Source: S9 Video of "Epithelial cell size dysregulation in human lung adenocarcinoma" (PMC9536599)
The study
The authors image fixed human lung tumours and normal lung in 3D, measuring epithelial cells and nuclei. They also examine thin proSPC-stained structures, which they call processes, associated with alveolar type 2 (AT2) cells.

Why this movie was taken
It is one of a set following immunostained, formaldehyde-fixed, paraffin-embedded sections during gentle enzymatic digestion of the extracellular matrix (ECM). The tissue is fixed, not living. This one shows normal human lung at room temperature in a collagenase/elastase/hyaluronidase cocktail according to the caption (the methods say collagenase/dispase plus hyaluronidase). Green is prosurfactant protein C (proSPC), an AT2 cell marker; cyan is DNA (Hoechst 33342 was added for these digests). Single panel, spinning-disk confocal, 60x water objective, shown as a 3D perspective view with autoscaled channels. Time steps in the set ranged from 1 s to 1 min; the step here is not stated, and the printed clock is too small to read reliably. Scale bar 2 µm, valid for the point nearest the viewer.

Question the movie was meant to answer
How do the proSPC-stained processes and AT2 cells behave as the surrounding ECM is digested, and are the processes part of that matrix?

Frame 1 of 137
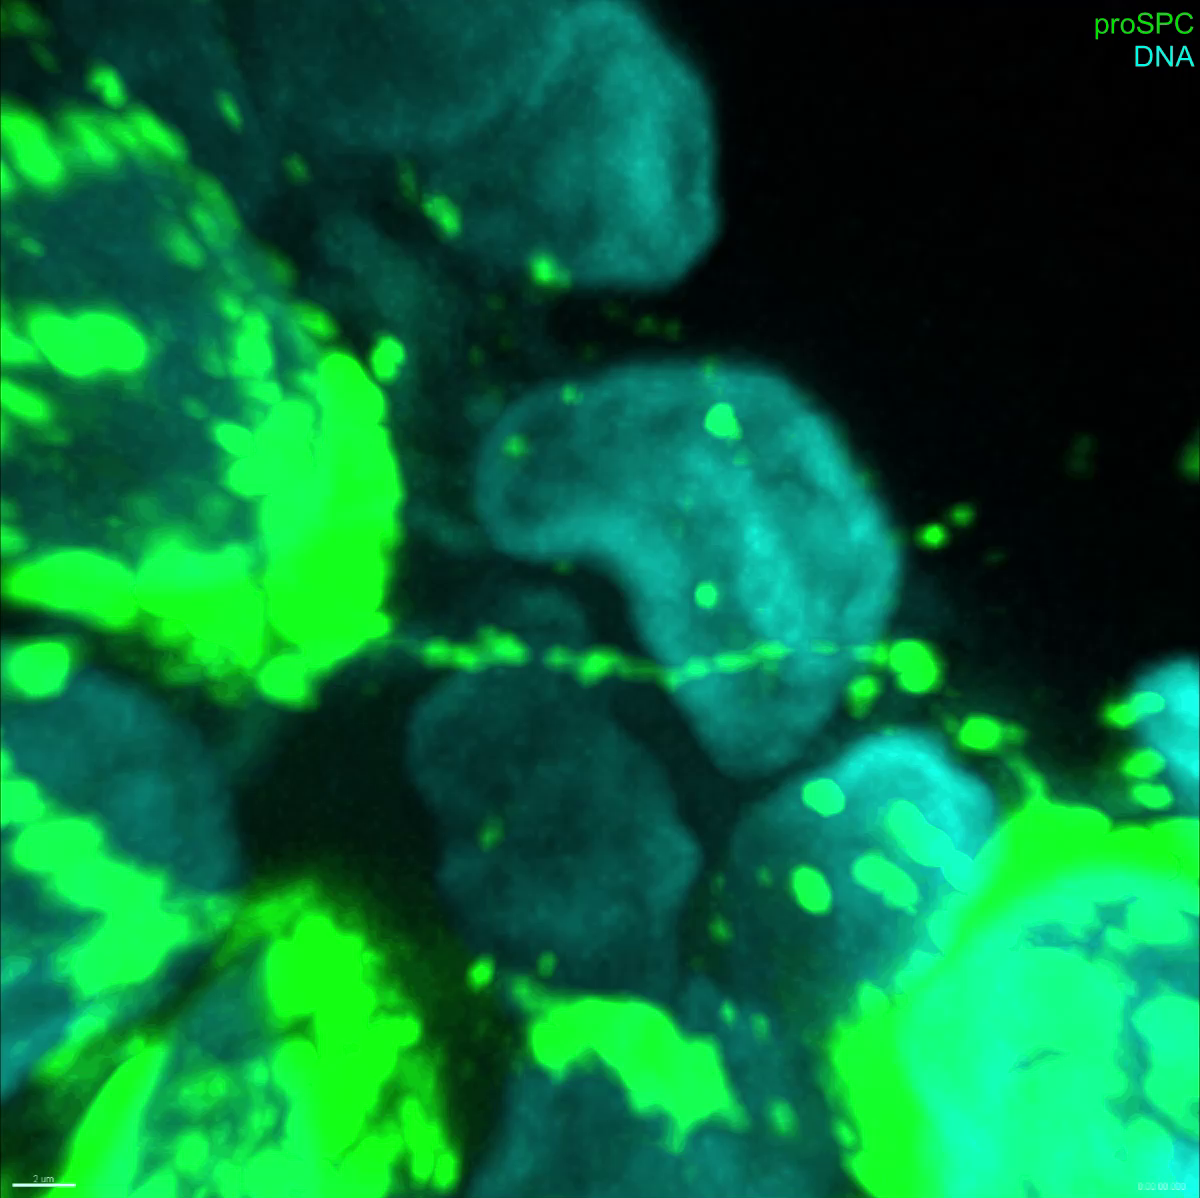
This is the wall of normal human alveoli, where AT2 cells make surfactant. In life, they synthesise proSPC as a membrane-inserted precursor and cleave it on its way to the lamellar bodies (PMC12621905), which release mature SP-C with surfactant lipid into the airspace. Here the AT2 cells show as large bodies packed with rounded proSPC-rich compartments, crowded around dimmer, proSPC-poor interiors that probably hold the nuclei. Between them lie nuclei with little or no proSPC around them, including a deeply indented one; these could be endothelial, alveolar type 1, stromal or immune cells, which DNA alone cannot separate. The empty region beside them is probably airspace.

A thin, beaded proSPC strand leaves the edge of one AT2 cell and runs almost straight past these nuclei for roughly 16-17 µm, ending in larger puncta near another AT2 cell. The beads could be cargo held in a narrow cell extension, or proSPC stuck to a matrix fibre.

Digestion should help separate these: a matrix fibre should be cut or dissolve, whereas a cell extension should persist, perhaps shifting as its supports go. The matrix itself is unlabelled, and the cells are fixed, so any movement will be mechanical. For now the strand looks nearly continuous and the cells compact.

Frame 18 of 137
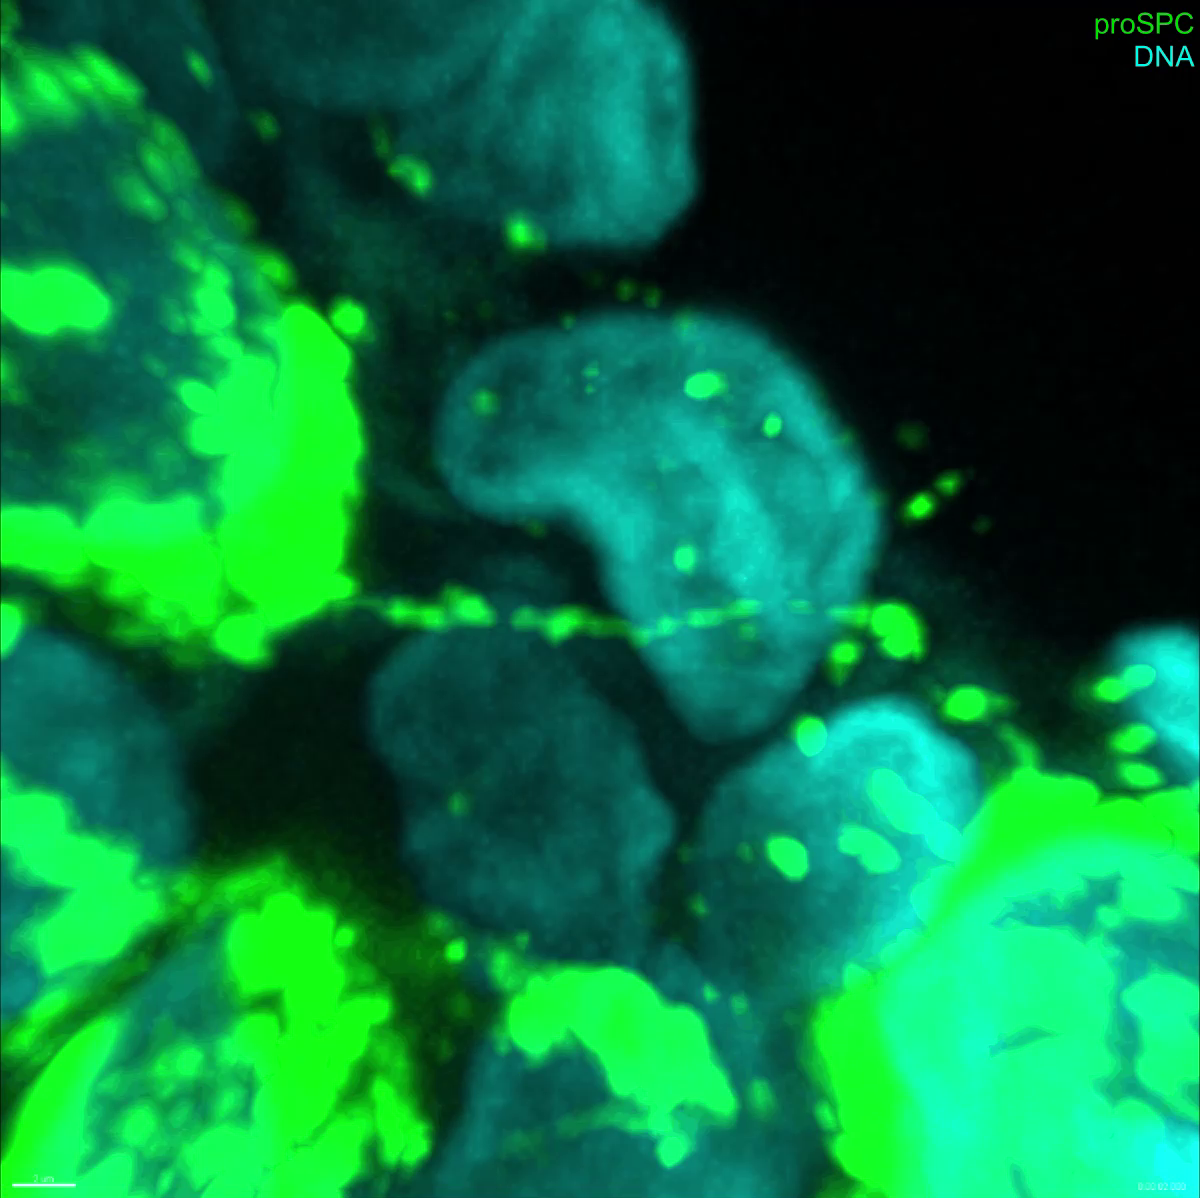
The enzymes have not yet visibly cut or loosened the AT2 strand. It stays attached to the edge of the same AT2 cell and keeps its bead order as the alveolar wall shifts, by about 1.7 µm at the AT2 cell and 1.3 µm at the strand's far end. The strand is roughly 4% longer, but the indented nucleus has enlarged about as much, so the tissue has probably swelled slightly or moved closer in this perspective view. That argues against selective stretching of the strand or cells pulling apart.

Not every proSPC deposit follows the wall. One punctum over the nucleus beside the large AT2 cell shifts about 1 µm relative to its neighbours, while a few puncta over the airspace and the indented nucleus vanish or appear. Some are probably loosely held vesicle remnants or released surfactant material, although differences in depth could contribute.

The strand's survival fits a cell extension but does not yet rule out a matrix fibre, because digestion has little visible effect so far and the matrix is unlabelled.

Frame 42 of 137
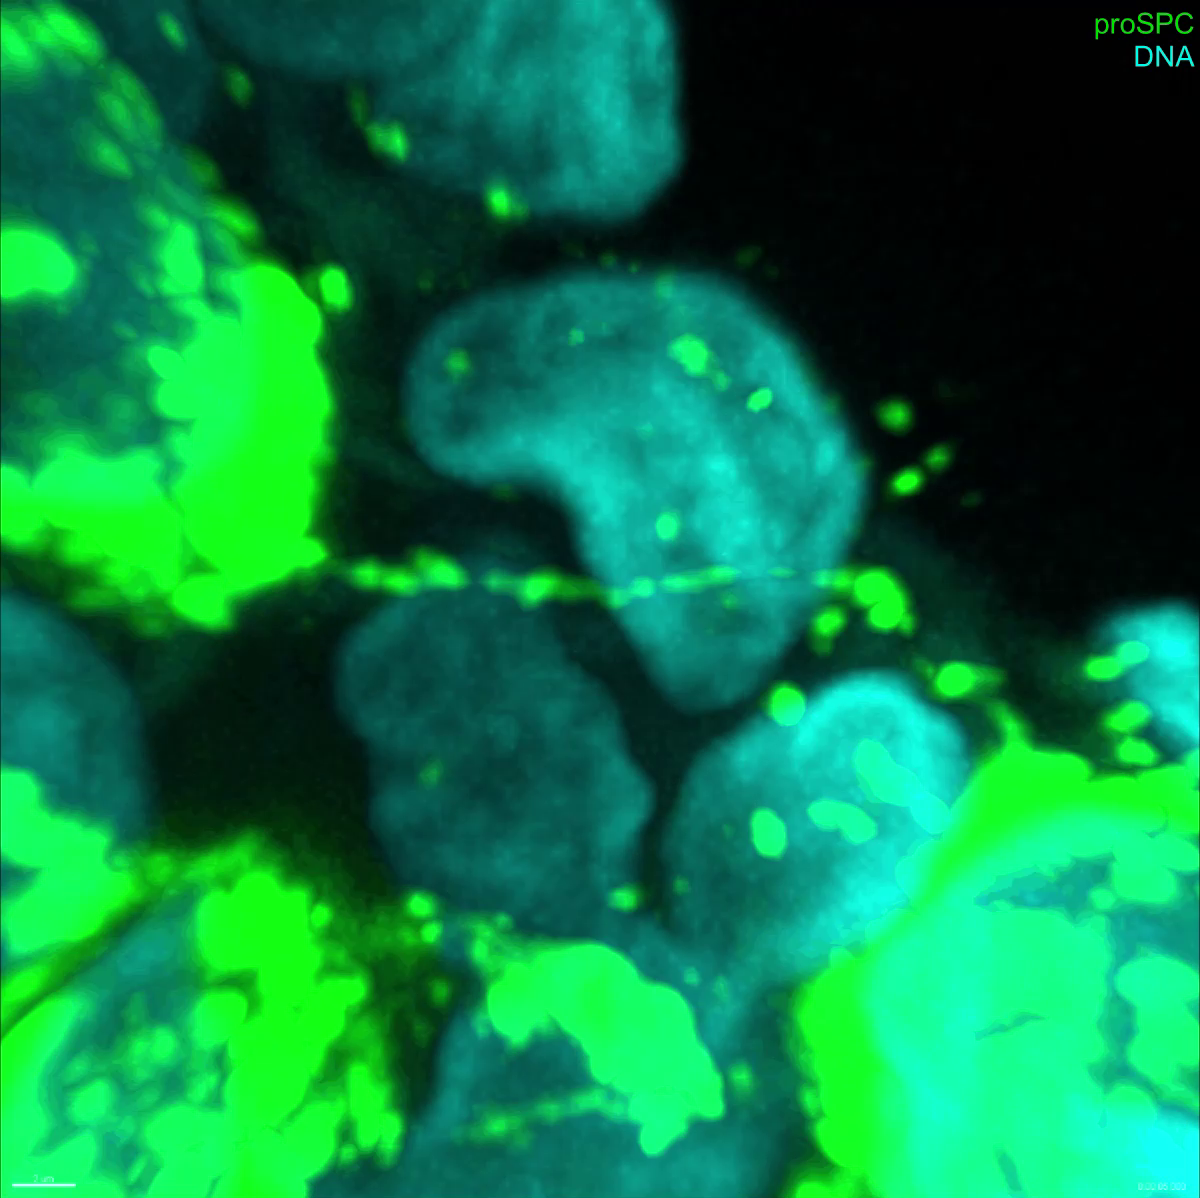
The alveolar wall keeps drifting with its cells in contact, but not quite as a rigid piece. Over this interval the AT2 cell, strand and neighbouring nuclei move together by 1-1.5 µm at a fairly steady pace, while the gap between the indented nucleus and the one above it narrows from about 2.4 to 2.1 µm. The strand lengthens by about 3% and the indented nucleus enlarges by nearly 3%, so the strand is not being singled out for stretching. Approach toward the viewer could enlarge both but should also widen the gap, so slight nuclear swelling or a tilt of the wall probably contributes.

The strand keeps its bead order and its larger terminal puncta. Its thin root at the AT2 cell stays joined and its proSPC signal does not fade, so nothing here suggests a cut.

The puncta beside the airspace largely keep their spacing, suggesting that they are tethered rather than floating freely. One appears brighter, and another emerges near the lower AT2 cell, perhaps from a different depth. The strand's survival still cannot distinguish a cell extension from an undigested fibre.

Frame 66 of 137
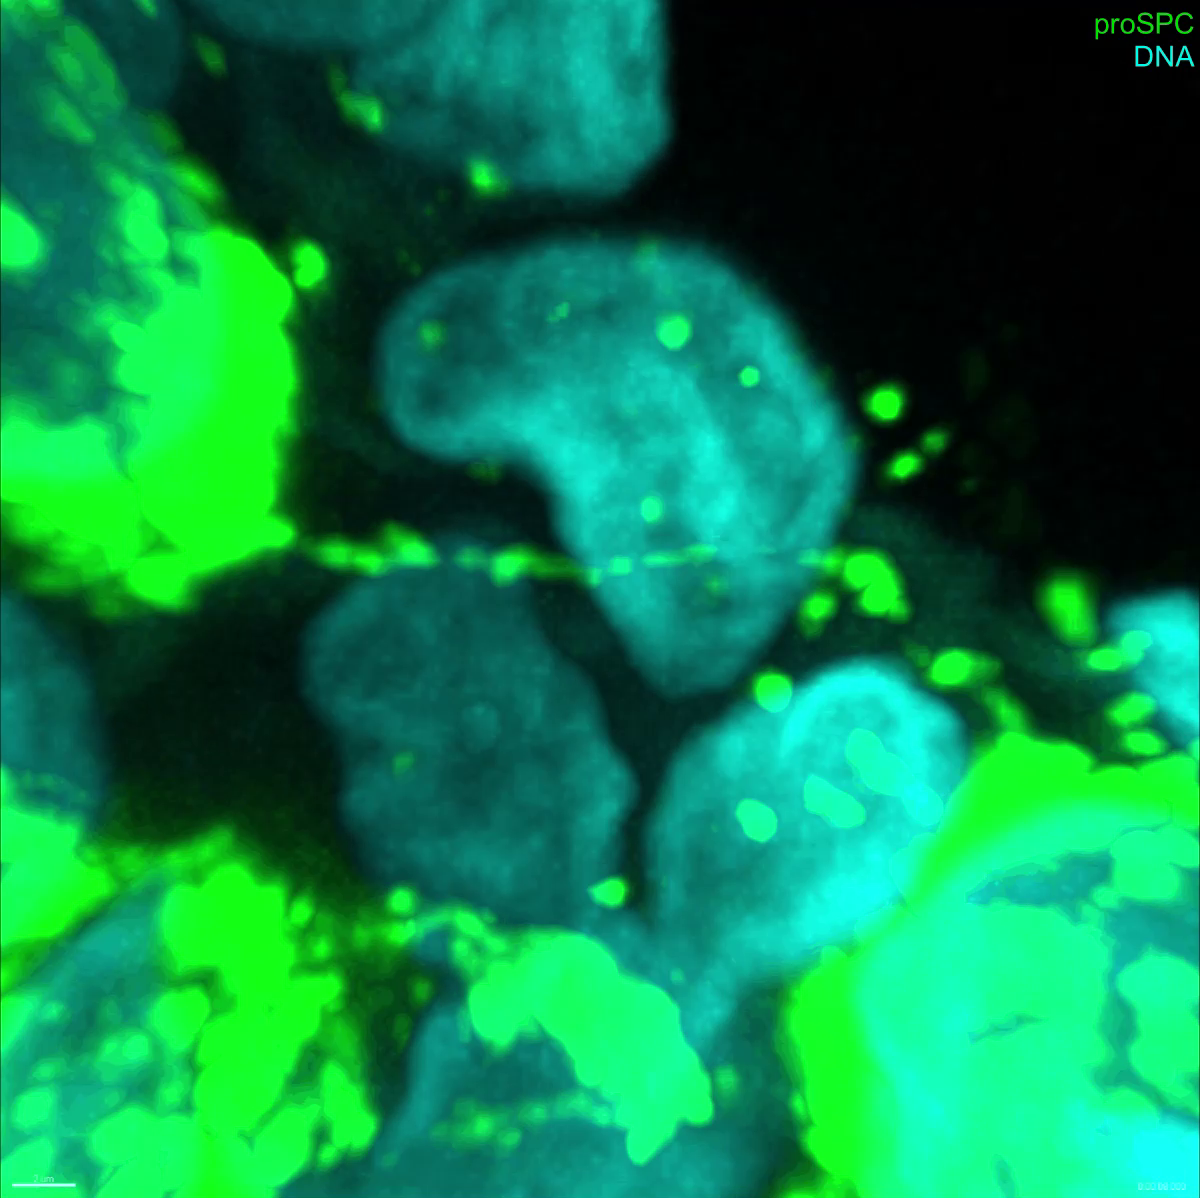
The nuclei and the strand are now enlarging more clearly, with no sign of cells detaching from one another. The AT2 cell at the strand's root moves outward by about 1.2 µm, while the AT2 cell near the far end barely moves. The strand lengthens by about 4-5% and the indented nucleus enlarges by about 4%, so overall stretching of the strand still matches its surroundings. The gap above the indented nucleus keeps narrowing, to about 1.8 µm, which again points to swelling or tilt in addition to any approach toward the viewer.

The strand's beads stay in order and its root contact holds, but it is straightening: the sideways bow in its middle has shrunk from about 0.85 to 0.6 µm since the first frame, although simple enlargement would have increased it. The strand could be drawn slightly taut as its AT2 cell moves away, or the wall could be turning. A stretch across the indented nucleus looks fainter as the DNA signal beneath it rises; local loss or a depth change could add to this.

An elongated proSPC particle suddenly appears beside the airspace, after only faint smears nearby. It is probably a loose fragment that drifted in, perhaps freed by digestion elsewhere, since no AT2 cell here visibly shed it. The strand has outlasted such mobile material, but without a matrix label its identity remains open.

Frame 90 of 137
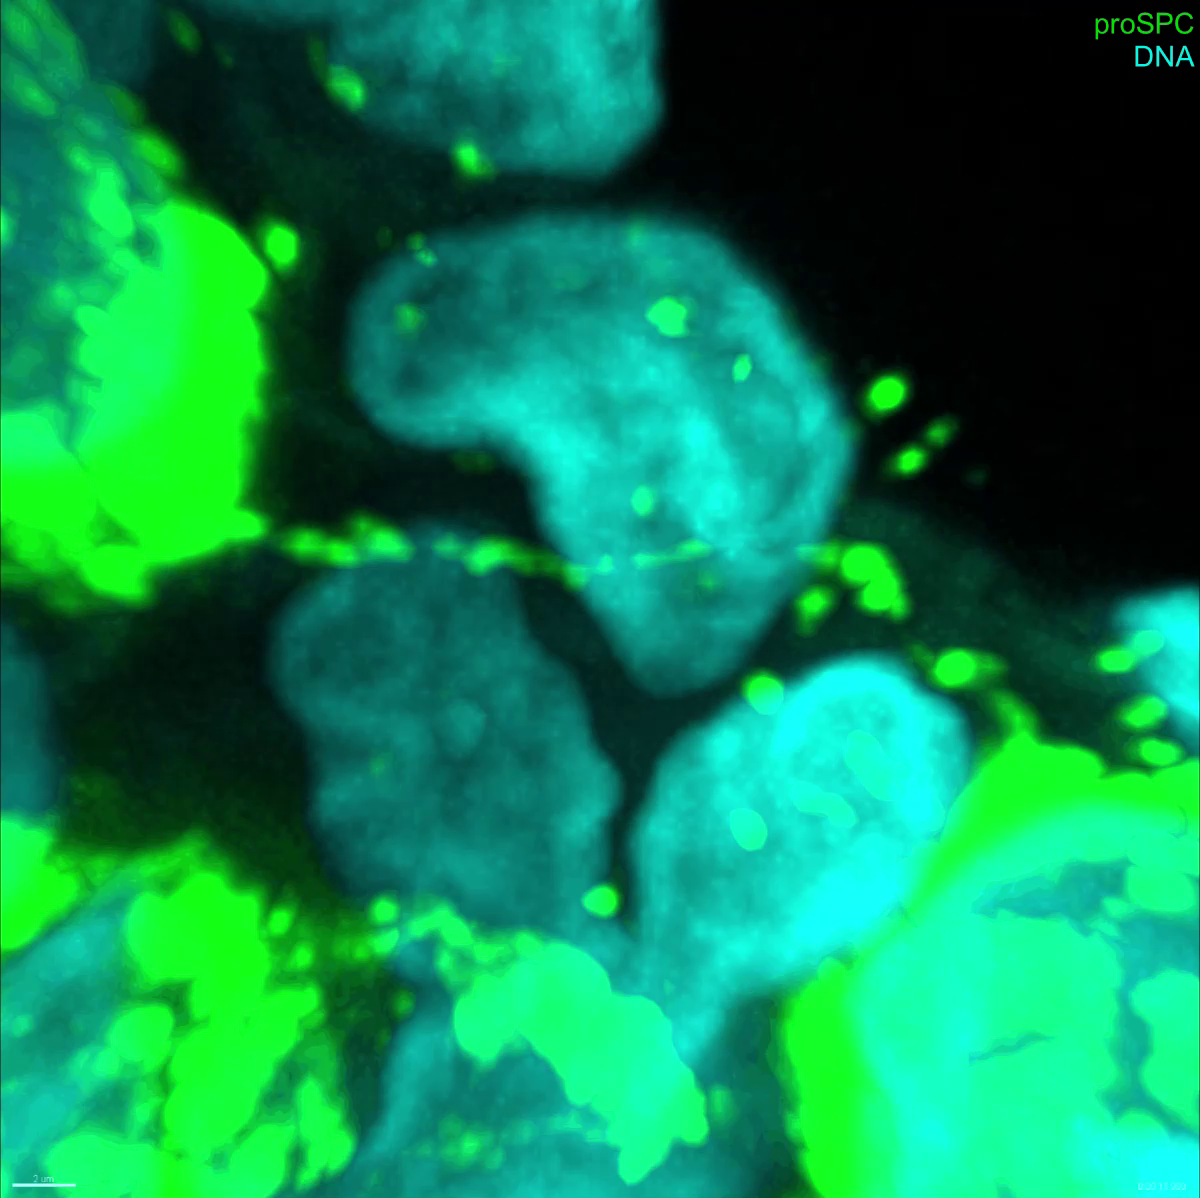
The cells of the alveolar wall stay together, with no sign that digestion has released them, but the wall is not simply being magnified. The strand's AT2 cell shifts outward by about 1 µm while the far end barely moves, and the strand lengthens by about 5%, matching the indented nucleus. Since the first frame both have grown by about 17%. Tissue rising toward the viewer would enlarge nuclei and gaps alike; instead the narrow gap between the two lower nuclei stays near 1 µm, and the gap above the indented nucleus has closed from about 2.5 to 1.6 µm. Matrix loss that let the cells spread should also widen these gaps. Nuclear swelling in the digestion buffer, a tilt of the wall or nuclei overlapping at different depths would fit better, though 17% is a lot for crosslinked nuclei to swell.

The strand keeps its bead order, terminal puncta and root contact, and its overall lengthening matches the nuclei. The elongated proSPC particle beside the airspace has gone after only a brief appearance, while the puncta near it remain, supporting a loose fragment passing through. The strand is held far more firmly, but that fits either a cell extension or an undigested fibre.

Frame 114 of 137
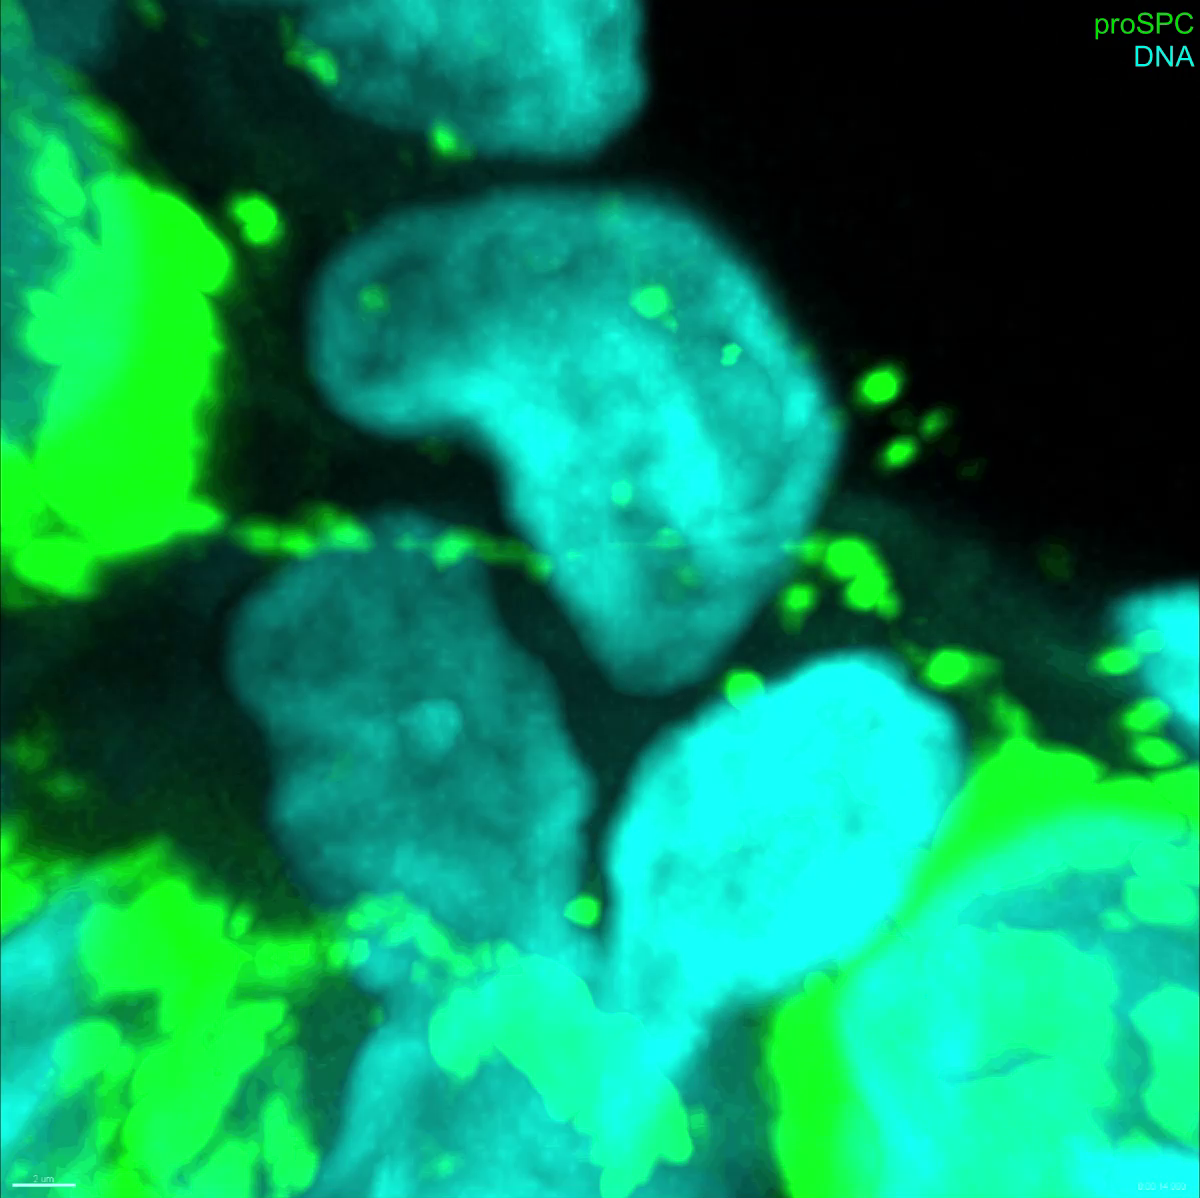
The most striking change is at the lower AT2 cell, where a proSPC-rich lobe about 3 µm long now reaches across the gap toward the neighbouring deposit. Only separate puncta lay there earlier in the interval. Since fixed cells cannot grow, the lobe is probably packed proSPC compartments sliding or unfolding from a loosened cell edge, or material brought into view as depth changes. The punctum beside the strand's AT2 cell changes in the same step: it becomes larger and notched, and its centre moves about 0.5 µm farther from the cell edge. Together they could be the first sign of proSPC material working loose, but no AT2 cell is freed.

The wall otherwise continues its shift, and the held image midway is a repeat rather than a pause in the tissue. The strand lengthens by about 5%, as does the indented nucleus. Its root, bead order and terminal puncta persist.

The strand's crossing over the indented nucleus is now very faint, while three puncta over the brightest nucleus disappear as its DNA signal saturates. Saturation alone can hide those puncta. It does not fully explain the faint crossing, where the display is not saturated throughout, so a depth change or some local loss of proSPC may contribute; I would not call this a cut. The strand's anchorage remains firm, but cell and matrix are still not distinguished.

